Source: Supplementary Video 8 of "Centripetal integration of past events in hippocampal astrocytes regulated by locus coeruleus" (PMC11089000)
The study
The authors use two-photon calcium imaging through an implanted window in hippocampal CA1 of head-fixed mice, and test how astrocyte calcium relates to behaviour, arousal and the locus coeruleus (LC), a noradrenergic brainstem nucleus.

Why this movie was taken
It belongs to the optogenetic experiments. In a behaving DBH-iCre mouse, LC neurons express the red-shifted opsin ChrimsonR and are stimulated through an optical fibre. Astrocytes in stratum oriens express GCaMP6s (virus, GFAP promoter; brighter when calcium rises). The recording was denoised with a deep network, then averaged over repeated stimulations. After a title card come, per the caption, raw fluorescence, then average fluorescence with ∆F/F overlaid in yellow, then zooms of three selected astrocytes; the last frame shows four panels, so the exact layout is unsure. Full field 650 × 650 µm; recorded at 30.88 Hz, shown faster. A clock in seconds is printed; its relation to stimulus onset is not stated.

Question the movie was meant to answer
Does calcium in hippocampal astrocytes change around LC stimulation, and if so when and in which parts of the cell?

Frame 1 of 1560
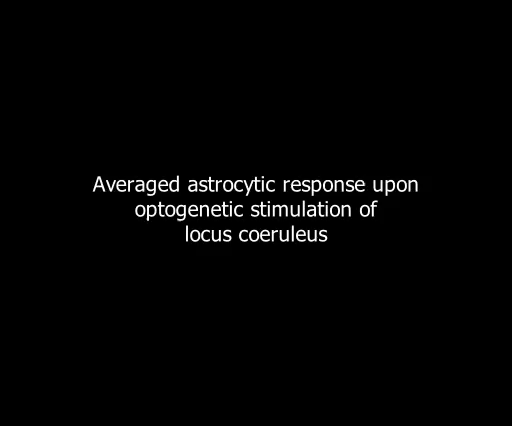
Astrocytes in stratum oriens of CA1 tile the neuropil around pyramidal-cell basal dendrites, each with a soma, branching processes, very fine leaflets near synapses and endfeet on vessels. LC neurons in the brainstem send long, varicose axons into this layer and release noradrenaline largely by volume transmission, so one burst can reach many astrocytes at once. In other work, noradrenaline acts on astrocytes mainly through α1-adrenoceptors: Gq and phospholipase C make IP3, which opens IP3R2 channels on the endoplasmic reticulum, and calcium rises over seconds.

Here light drives ChrimsonR-expressing LC neurons, and GCaMP6s reports astrocyte calcium. The experiment asks whether calcium changes around stimulation, when, and whether processes or somata lead. LC firing also raises arousal and can prompt movement, and LC axons can co-release dopamine, so a response need not be a direct noradrenergic effect on astrocytes. Averaging over repeated stimulations keeps what is time-locked to the light and dilutes spontaneous events, but it also hides trial-to-trial variation.

The astrocytes' state cannot be read yet: this frame is only a title card announcing an averaged response to LC stimulation, with no cells, baseline calcium or clock shown.

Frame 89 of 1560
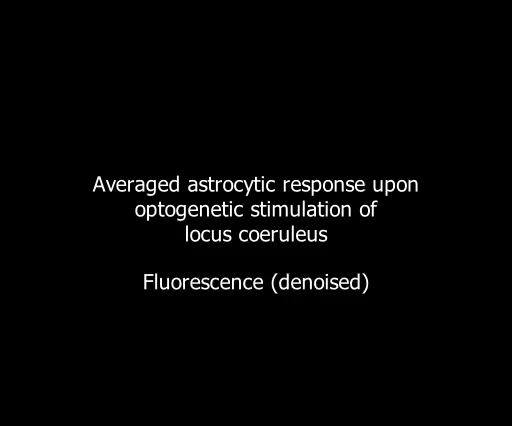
The astrocytes are still out of view, so nothing can yet be said about their calcium; the title card has only gained a line announcing that denoised fluorescence comes first. That matters for reading the cells. Raw GCaMP6s brightness reflects calcium, but also how much indicator each astrocyte expresses and how much of it lies in the focal plane. Somata and thick processes will therefore probably look bright even at rest, while the fine leaflets, which hold little cytosol each, should merge into a dim haze between them. A bright cell is not necessarily an active one; only a rise over its own baseline would report calcium entering the cytosol. Denoising helps reveal weak signals in that haze, but it may also smooth very brief or very local events, so small differences in onset between processes and soma will need caution.

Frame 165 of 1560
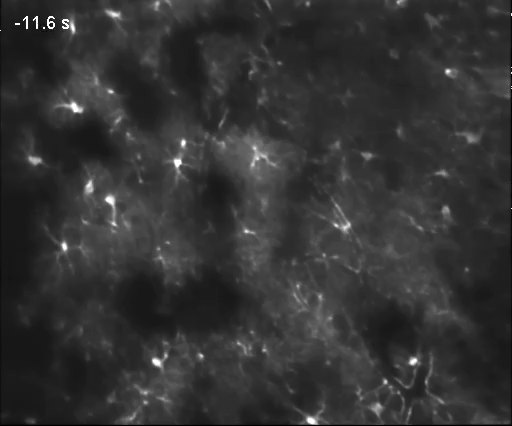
The astrocytes are now in view and probably at rest: the clock reads −11.6 s, and a negative time suggests, though it is not stated, that LC stimulation comes at zero. If so, LC neurons are firing only at their own spontaneous rate, and this is the baseline for judging any rise. As expected, GCaMP6s is brightest in scattered somata and the thick processes radiating from them, with a dim haze between that probably comes from unresolved leaflets of many cells. Brightness varies widely between cells, which one frame cannot separate into differences in expression, focal depth or resting calcium.

Near one corner of the layer, bright processes line a dark, branched space, probably astrocyte endfeet wrapping a vessel. The broader dark patches could be vessel lumens, shadows from vessels above, or poorly labelled tissue, so they do not show astrocytes with low calcium.

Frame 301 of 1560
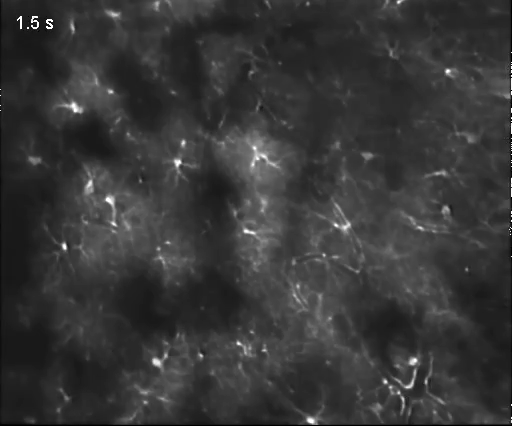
The astrocytes settle to baseline, then begin to respond between −0.8 and 1.5 s, which supports zero as the start of LC stimulation. The baseline is not quite flat: some somata lose about a fifth of their brightness by −6 s, perhaps residual calcium clearing. The rise favours haze and processes over somata. Haze below the central astrocyte starts to brighten near 0.6 s and is up by about a third at 1.5 s; long, thin processes in the right half stand out, including an arc hardly visible before, and endfeet along one side of the vessel brighten several-fold.

This is probably an early calcium rise in leaflets and processes, which have much membrane for noradrenaline to act on and little cytosol to fill. In other work, during locomotion in cortex, astrocyte calcium starts in distal processes and then reaches the soma (PMC10278990). A delay near 1 s is quick but possible for α1-adrenoceptor–IP3 signalling.

A few somata on the right dim by 20–30%, and dark spots appear beside the vessel. This begins before zero, so it is unlikely to be a response to LC; denoising is a likelier cause. The layer does not shift sideways, although a small focal change cannot be excluded. A lasting rise reaching somata would favour calcium.

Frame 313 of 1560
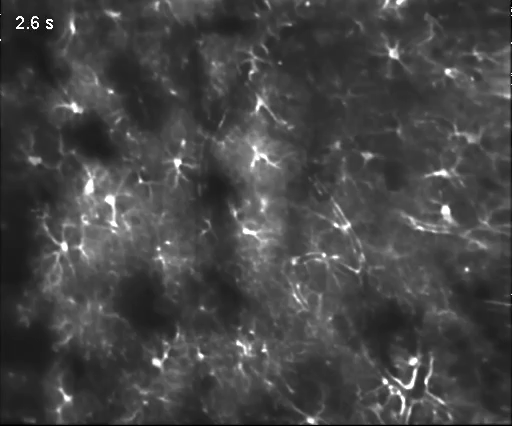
Calcium is now probably rising across much of the astrocyte population, and it has reached somata. Between 1.5 and 2.6 s, GCaMP6s brightens step by step in cells far apart. A star-shaped astrocyte in the upper right goes from faint to bright in soma and processes, another soma on the right brightens strongly, and fine branches emerge around cells on the left. The endfeet on the vessel brighten further. The cells stay in place, so this steady rise, now including somata, makes calcium more likely than the focal shift I raised earlier.

Near-simultaneous onset suggests a shared signal. In other work, waves between astrocytes travel roughly 10–20 µm/s, too slow to cross this field in a second. Noradrenaline released throughout the layer would fit, with IP3 building up in each cell, though evoked arousal could contribute. Some somata barely change, perhaps because they respond later or less.

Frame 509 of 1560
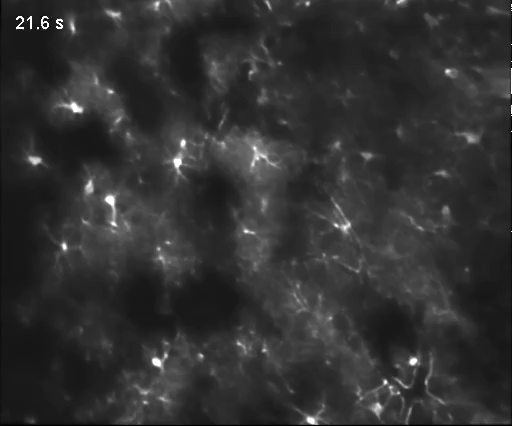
Astrocyte calcium climbs to a peak across the layer, then falls over more than ten seconds. GCaMP6s is brightest near 6 s in somata, processes, endfeet and the haze between, so the response probably includes fine leaflets; averaged over the field, half of the rise is lost by about 13 s. A radiating astrocyte on the left fills throughout its arbor, then by 21.6 s little more than its soma stands out.

Timing differs between cells: the star-shaped astrocyte in the upper right is fading by 9 s, whereas a soma near the left edge rises mostly after 2.6 s and remains bright longer. This supports late responders, and may reflect differences in local noradrenaline, receptors or stores.

The decline outlasts GCaMP6s's roughly one- to two-second decay, so it probably tracks noradrenaline clearance, IP3 breakdown, and pumping of calcium into the endoplasmic reticulum or out of the cell; trial averaging may broaden it. One half of a dark patch in the lower left is not empty: a dim soma there brightens about fivefold with its surrounding haze by 4 s, has lost half the rise by 8 s, and then the patch looks dark again. An astrocyte with little indicator therefore joins in and recovers early.

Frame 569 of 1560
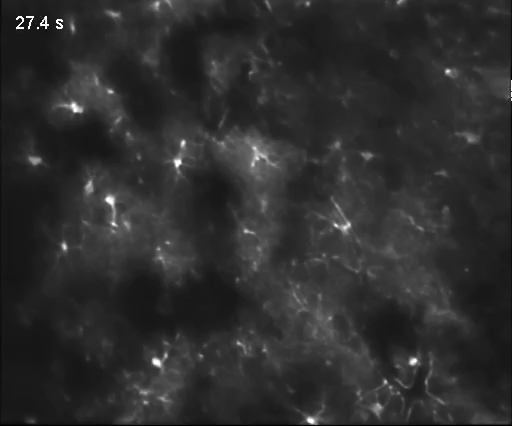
The astrocytes are in the slow tail of recovery, clearing the last of the evoked calcium with no second wave. Between 21.6 and 27.4 s, GCaMP6s fades gradually in several somata on the left, including one near the edge of the field that loses about 30%, and in the endfeet around the vessel. Thin processes on the right also lose contrast, while the central astrocyte dims by only about a tenth and its surrounding haze changes little.

This tail is probably set by calcium pumps: as cytosolic calcium approaches rest, SERCA and plasma-membrane pumps work more slowly, and IP3 production has presumably fallen after noradrenaline was cleared. Averaging trials that end at different times could also stretch it. Somata that stay bright need not still be active, since they hold much indicator; ∆F/F should show whether they have returned to baseline.

The field as a whole ends slightly below its level just before zero, so a slow drift or a falling resting calcium adds to this dimming. Hardly any structure brightens, so there is little sign of late local activity.

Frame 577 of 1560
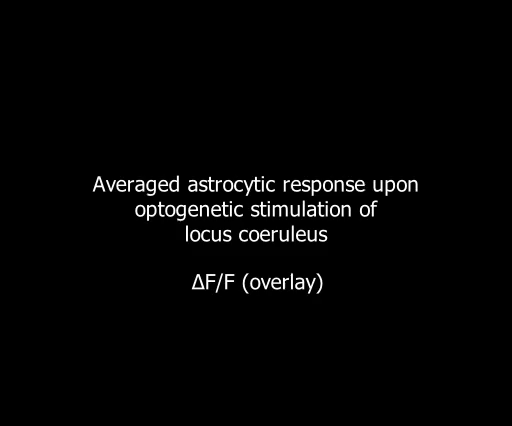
The astrocytes hold nearly steady from 27.4 s to 28.0 s, when the raw sequence ends: somata, endfeet and haze look the same, so any remaining calcium clearance is too slow to show in 0.6 s. Whether every cell has regained its pre-stimulus calcium is still open.

The card now announces ∆F/F, which should address this by dividing each region's change by its own baseline, largely cancelling differences in indicator expression. Leaflets and thin processes, dim in raw fluorescence, can then show large relative rises if noradrenaline acts on them strongly, while somata that are always bright should drop out unless their calcium truly changes. If the evoked rise is shared across the population, ∆F/F should appear around 1–3 s in many separate territories, peak near 6 s and fade unevenly. Relative signals also exaggerate noise where baseline is low, and ∆F/F does not remove tissue movement, so changes along vessel edges will still need care.

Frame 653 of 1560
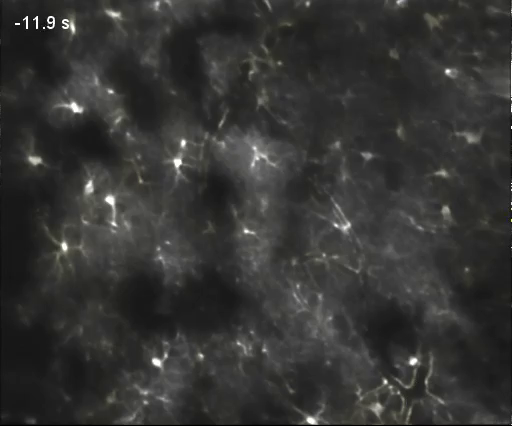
The astrocytes are back at pre-stimulation rest: the clock restarts at −11.9 s, so this is the same averaged response replayed, not a second one. Grey-level brightness should now be the fixed average, so a bright soma or the visible arc of processes on the right says nothing about calcium at this moment; only the ∆F/F overlay does.

That overlay is weak and sparse, consistent with low calcium across most of the layer. Faint signal lies along the endfeet around the vessel, the arms of the radiating astrocyte on the left, thin processes and some dim somata on the right. The brightest somata show almost none, although their brightness could mask a weak overlay.

The faint signal may be spontaneous calcium activity that averaging did not remove, or simply a baseline set at low fluorescence, which would make rest slightly positive. Several of these structures also brightened after time zero, so they may be where calcium varies most.

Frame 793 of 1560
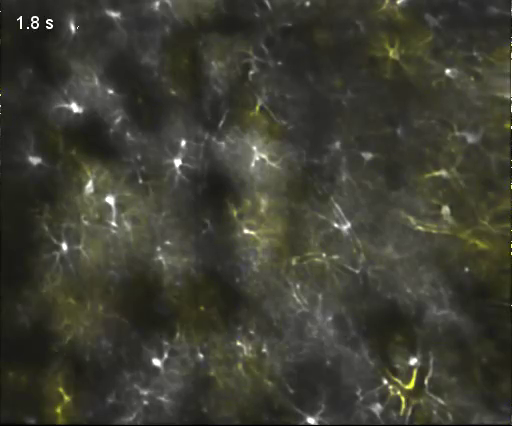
Astrocyte calcium rises in many separate territories shortly after time zero. ∆F/F is almost absent from −7.2 to −0.6 s, yet by 1.8 s it marks endfeet along one side of the vessel, long processes on the right, the star-shaped astrocyte in the upper right, and hazy domains that are probably unresolved leaflets. In the star-shaped cell, the arms and surrounding haze lead: they carry signal at 1.2–1.5 s while most of the soma is still grey, and the soma starts to fill by 1.8 s. Most of the brightest somata show little, so the early response favours processes and fine branches but is patchy. The scattered onset fits noradrenaline released throughout the layer, acting on territories of differing sensitivity, better than a wave from one source.

The faint earlier signal faded by about −8 s, so it was not a constant baseline offset; it may be residual calcium recovery or slow drift. The vessel's walls hold their positions to within about a micrometre while the endfeet on one side brighten first, so this one-sided start probably reflects endfoot calcium rather than wall movement.

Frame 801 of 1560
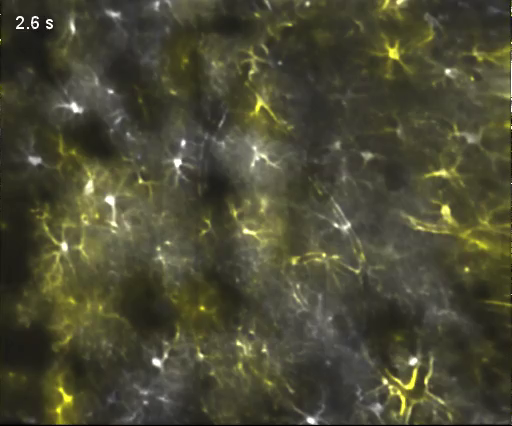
Astrocyte calcium is climbing steeply and spreading through individual arbors. Between 1.8 and 2.6 s, ∆F/F intensifies in territories already active and appears in others far apart, with no front crossing the layer, which again favours a shared signal over a travelling wave. In the radiating astrocyte on the left, outer branches and the surrounding haze strengthen first, then the arms fill toward the soma, whose rim is only beginning to gain overlay. Fine processes have much membrane per volume, so IP3 and calcium released from stores probably raise their concentration sooner; the soma's high resting brightness also hides part of its rise.

The lag varies: in the star-shaped astrocyte in the upper right, the soma follows its arms within about half a second and is already strong, and a cell near the long processes on the right also brightens in the soma. The bright central astrocyte gains only a weak signal in soma and arms, and several bright cells in the upper left and left of centre remain almost unchanged, so recruitment is uneven. Endfeet on the vessel's other side now gain signal, about a second after the first. GCaMP6s's slow rise means true calcium onset precedes what is seen.

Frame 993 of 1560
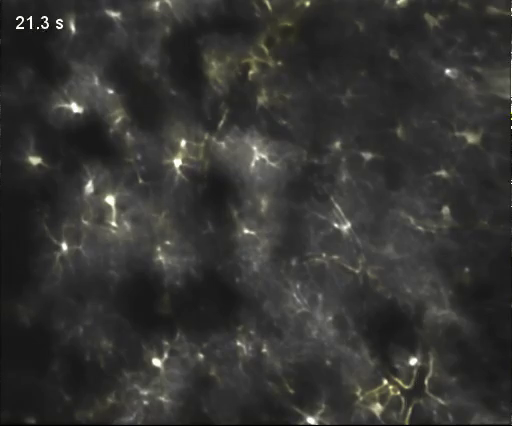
Astrocyte calcium peaks across much of the layer near 6 s, stays high in many cells at 8.8 s, then falls more slowly than it rose. In the radiating astrocyte on the left, ∆F/F fills the rim of the soma by 5.6 s, after its branches, although the bright core can show little overlay. The surrounding haze loses signal first, while the soma's rim and thick arms stay elevated to about 15 s. Thin compartments probably exchange calcium faster through their large membrane area, whereas a soma fills and empties slowly.

Cells also differ. The soma near the left edge responds only after 2.6 s and keeps a trace at 21.3 s, as do endfeet on the lower-right vessel, so recovery is incomplete there. The bright central astrocyte does respond, with a modest ∆F/F that peaks near 4–6 s and fades slowly; since its indicator is bright at rest, even a clear rise is a small fraction of baseline.

In one half of the dark patch in the lower left, a dim soma and its haze respond strongly by 4 s and fall to half by about 8 s, well before their surroundings. That part of the patch darkens again because an astrocyte territory recovers early, not because new tissue goes dark.

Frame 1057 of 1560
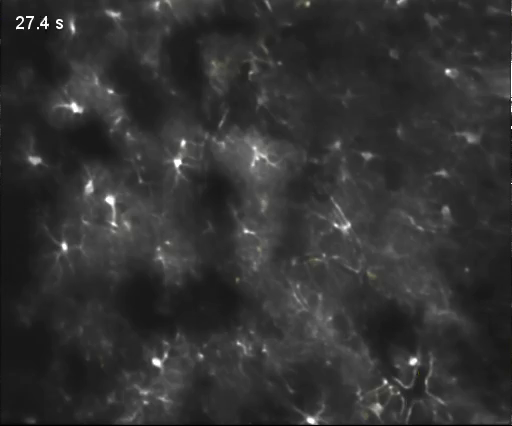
The astrocytes return almost to baseline, which answers the question the raw sequence left open. ∆F/F fades smoothly from 21.3 s to almost nothing across most of the layer at 27.4 s. The soma near the left edge and the neighbouring pair of bright somata with their branches lose their last signal over this interval. They stay bright here only because the grey image underneath is a fixed average, so the loss of overlay, not their brightness, shows the recovery.

Clearance is uneven to the end. Weak signal persists in fine processes beside the lower-right vessel, in a hazy domain in the upper centre, which reaches half of its fall only near 20 s, and at points along the arc on the right. Thin compartments therefore do not always recover first. Local noradrenaline, IP3 or pump activity may differ there, though low baselines exaggerate small residues and slight tissue movement could leave some.

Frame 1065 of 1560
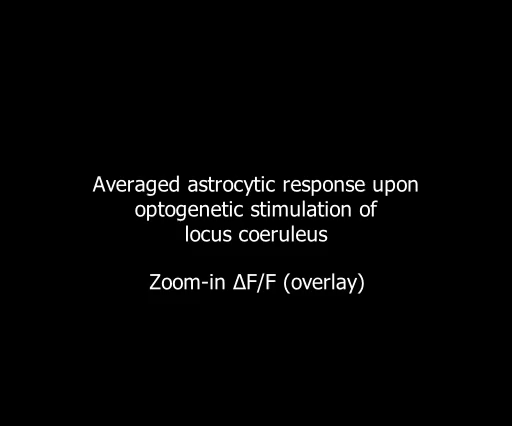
The astrocytes hold almost steady from 27.4 s to 28.0 s, where the full-field sequence ends. Faint ∆F/F still marks the hazy domain in the upper centre, points along the arc on the right and fine processes beside the lower-right vessel. If this is calcium, its clearance there is too slow to show in 0.6 s; a lasting residue would instead point to a small tissue shift, and the recording stops too early to decide.

The card now announces zooms, where single astrocytes can show how the response moves inside a cell. If calcium release starts in fine branches, ∆F/F should appear in the outer arbor and haze before the soma, as in the radiating astrocyte on the left and, with a shorter lag, in the star-shaped cell; if stores open everywhere at once, all parts should rise together. The cells shown were selected, so they can illustrate this order but not how common it is.

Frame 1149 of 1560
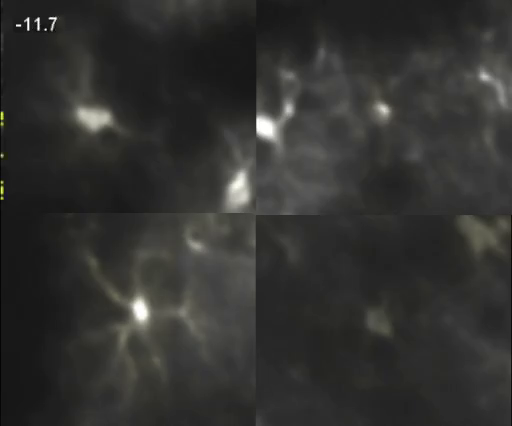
The astrocytes are at rest again: the clock restarts at −11.7 s, so this is the same averaged response, now enlarged in four pieces of tissue. The two left-hand pieces lie almost side by side in the layer, about 20 µm apart; the other two come from elsewhere. ∆F/F is only a faint tint, clearest on the slender arms of the radiating astrocyte at lower left and the dim soma at lower right. Similar weak signal was present at −11.9 s in the full field and faded before stimulation, so it is probably residual calcium or drift, not an LC effect. Marks on the far left margin are probably an edge artefact.

The cells offer different tests. The radiating astrocyte, the one followed earlier, has a bright soma and several resolved arms, so it can best show whether calcium reaches branches before the soma. The bright soma at upper left is the late one near the left edge of the field. At upper right, a small soma from the lower part of the layer sits in textured haze, probably its own and its neighbours' fine processes. The dim lower-right soma belongs to the star-shaped astrocyte; it should mask a somatic rise least, though its low baseline could exaggerate one.

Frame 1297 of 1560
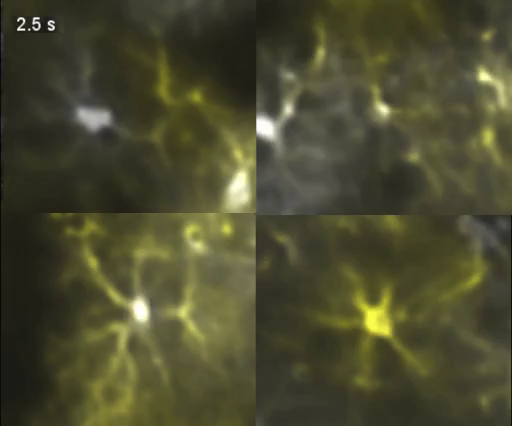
Astrocyte calcium rises steeply after time zero, and it starts in branches in both resolved astrocytes. ∆F/F is near zero from −7.1 to −2.1 s and barely detectable at 0.2 s, then strong at 2.5 s. That delay fits a receptor–IP3 cascade better than fast ion-channel entry, though GCaMP6s adds some lag.

In the radiating astrocyte, branches and surrounding haze respond while the soma shows little. The arm segment nearest the soma also lags behind its outer fork; this segment is not very bright, so masking is unlikely to be the whole explanation, and calcium release probably starts in the arbor. In the star-shaped astrocyte at lower right, arms gain signal from about 1.1 s around a still grey soma, which then fills over the next second; its arms reach half their rise near 1.9 s and its soma near 2.2 s. The order is the same, but the lag is much shorter.

At upper left, the bright soma stays unresponsive while thin processes nearby, almost invisible at rest, light up toward a neighbouring soma that responds. Sensitivity therefore probably differs even between adjacent cells, although these processes' owner is uncertain.

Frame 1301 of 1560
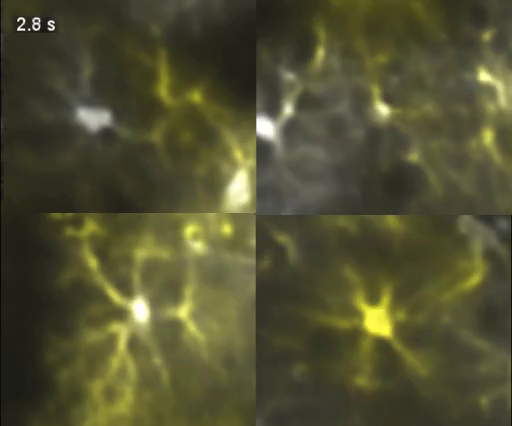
The radiating astrocyte is still loading calcium throughout its arbor. In 0.3 s, ∆F/F strengthens along several arms, at the outer fork on one side and in the surrounding haze together, with no visible front moving inward. This suggests many release sites in branches and leaflets, each still driven by IP3, with calcium itself probably helping open more IP3 receptors. A slow internal wave cannot be excluded, since at typical speeds it would cover only a few micrometres in this time. The arm segment between fork and soma still lags, and the soma gains little overlay, so the branch-first order holds for this cell.

The star-shaped astrocyte changes less, its soma brightening only slightly, so it is probably nearer its peak, although the overlay may be approaching its display limit. The unresponsive soma at upper left stays unchanged while its neighbouring processes remain active, supporting different sensitivity between adjacent cells.

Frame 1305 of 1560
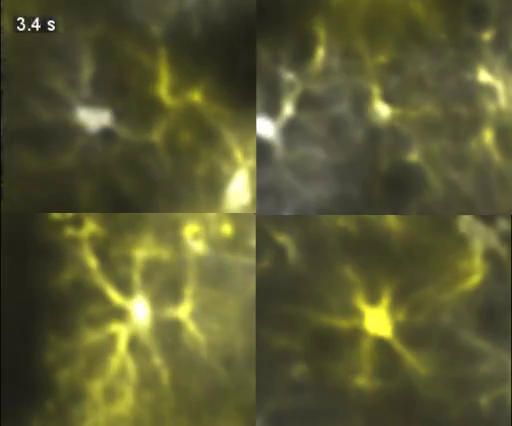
The radiating astrocyte's calcium rise is now reaching the base of its arbor and probably starting to enter the soma. From 2.8 to 3.4 s, ∆F/F strengthens step by step in the thick trunks just outside the soma, and a faint signal appears around the soma's rim, while its centre may be too bright to show any. This extends the branch-first order. Calcium spreading inward could trigger release nearer the soma, or the soma's own stores may simply respond later, with more cytosol to fill per membrane area. The short segment toward the side fork gains signal from the fork end but still lags at the soma.

Other somata follow: the one beside the active processes at upper left and the small one at upper right both gain ∆F/F. The soma I called unresponsive also takes on a very faint tint, so it may be a weak, late responder. The star-shaped astrocyte barely changes, consistent with being near its peak or the display limit.

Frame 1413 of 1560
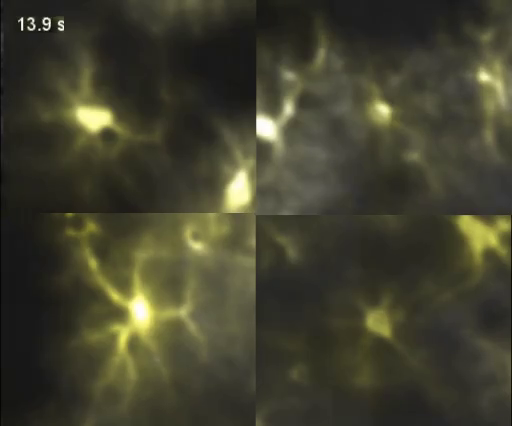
The radiating astrocyte completes its rise toward the soma, then recovers from the periphery first. By 5.2 s, ∆F/F fills the trunks, the soma's rim and the lagging segment toward the side fork. That segment reaches half its rise only after the soma's rim, so calcium does not simply run along each arm into the soma; some stretches of an arm seem to release late. Haze and fine branches fade after about 7 s and have lost half their signal by 10.5–12 s, the forks and segment by 13–14 s, while trunks and perisomatic cytoplasm keep more than half at 13.9 s. Leaflets probably clear calcium faster through their large membrane area, while the cell body has more to pump out and may also release later.

The bright upper-left soma is clearly a late responder: it gains strong ∆F/F by 5.2 s, its arms slightly ahead of it, and keeps it at 13.9 s, when the neighbouring early processes have almost gone silent. In the star-shaped astrocyte, the arms fall to half by about 10 s and the soma by 13 s. The cell body at its panel's corner, only beginning to respond at 2.8 s, passes half its rise near 4 s, after an adjacent process, and remains active. Neighbours thus differ in timing, perhaps through receptor density, IP3 threshold or local noradrenaline.

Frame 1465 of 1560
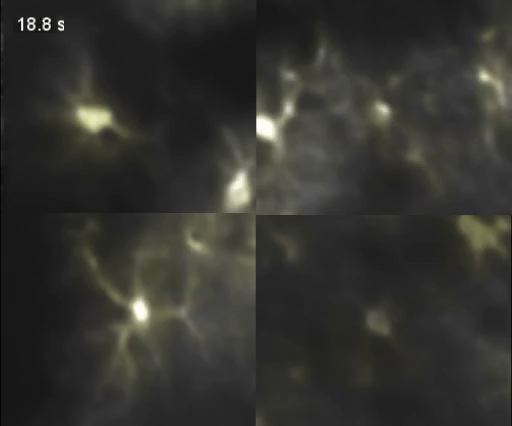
The radiating astrocyte is now clearing calcium from the compartments that had held it longest. From 13.9 to 18.8 s, ∆F/F falls to between a quarter and a third in its trunks, perisomatic rim and the segment toward the side fork, with no front retreating along the arms, and the surrounding haze is almost back to baseline. This suggests that SERCA and plasma-membrane pumps remove calcium locally in each compartment, rather than calcium draining from one part into another. The short segment still keeps more signal than the fork, and the trunks and soma's rim keep at least as much as the long arm and lower branches, so the periphery-first recovery continues.

Between cells, late responders recover last. The star-shaped astrocyte is almost grey while the cell beside it stays weakly active, and at upper left the late soma outlasts the early processes next to it, which are already silent. The response is therefore probably shifted in time between neighbours, perhaps because IP3 builds up and breaks down at different rates.

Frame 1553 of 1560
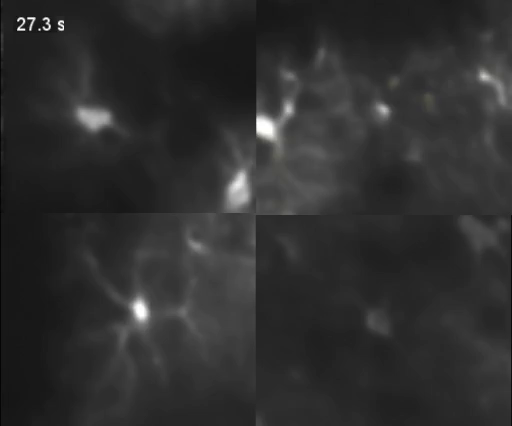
The astrocytes finish clearing the evoked calcium and settle near pre-stimulus levels, about 25 s after the presumed onset of LC stimulation. In the radiating astrocyte, ∆F/F fades from trunks, soma rim and arms together and is gone by 23 s, the haze having cleared first, again suggesting local pumping in each compartment. The late upper-left soma keeps a faint signal until about 25 s, after its earlier neighbour has gone almost grey, which supports late responders recovering last. Somata and arms remain visible because the grey image beneath is a fixed average, so only the missing overlay shows recovery.

Only a few weak spots remain in the upper-right haze; these may be small spontaneous events, slow clearance or noise from low baseline.

So calcium rises within seconds and recovers over tens of seconds, branches before soma in both the radiating and the star-shaped astrocyte, with a shorter lag in the second and different timing in their neighbours. A shared noradrenergic signal through IP3 would fit, but without receptor block, a contribution from evoked arousal or movement remains possible.

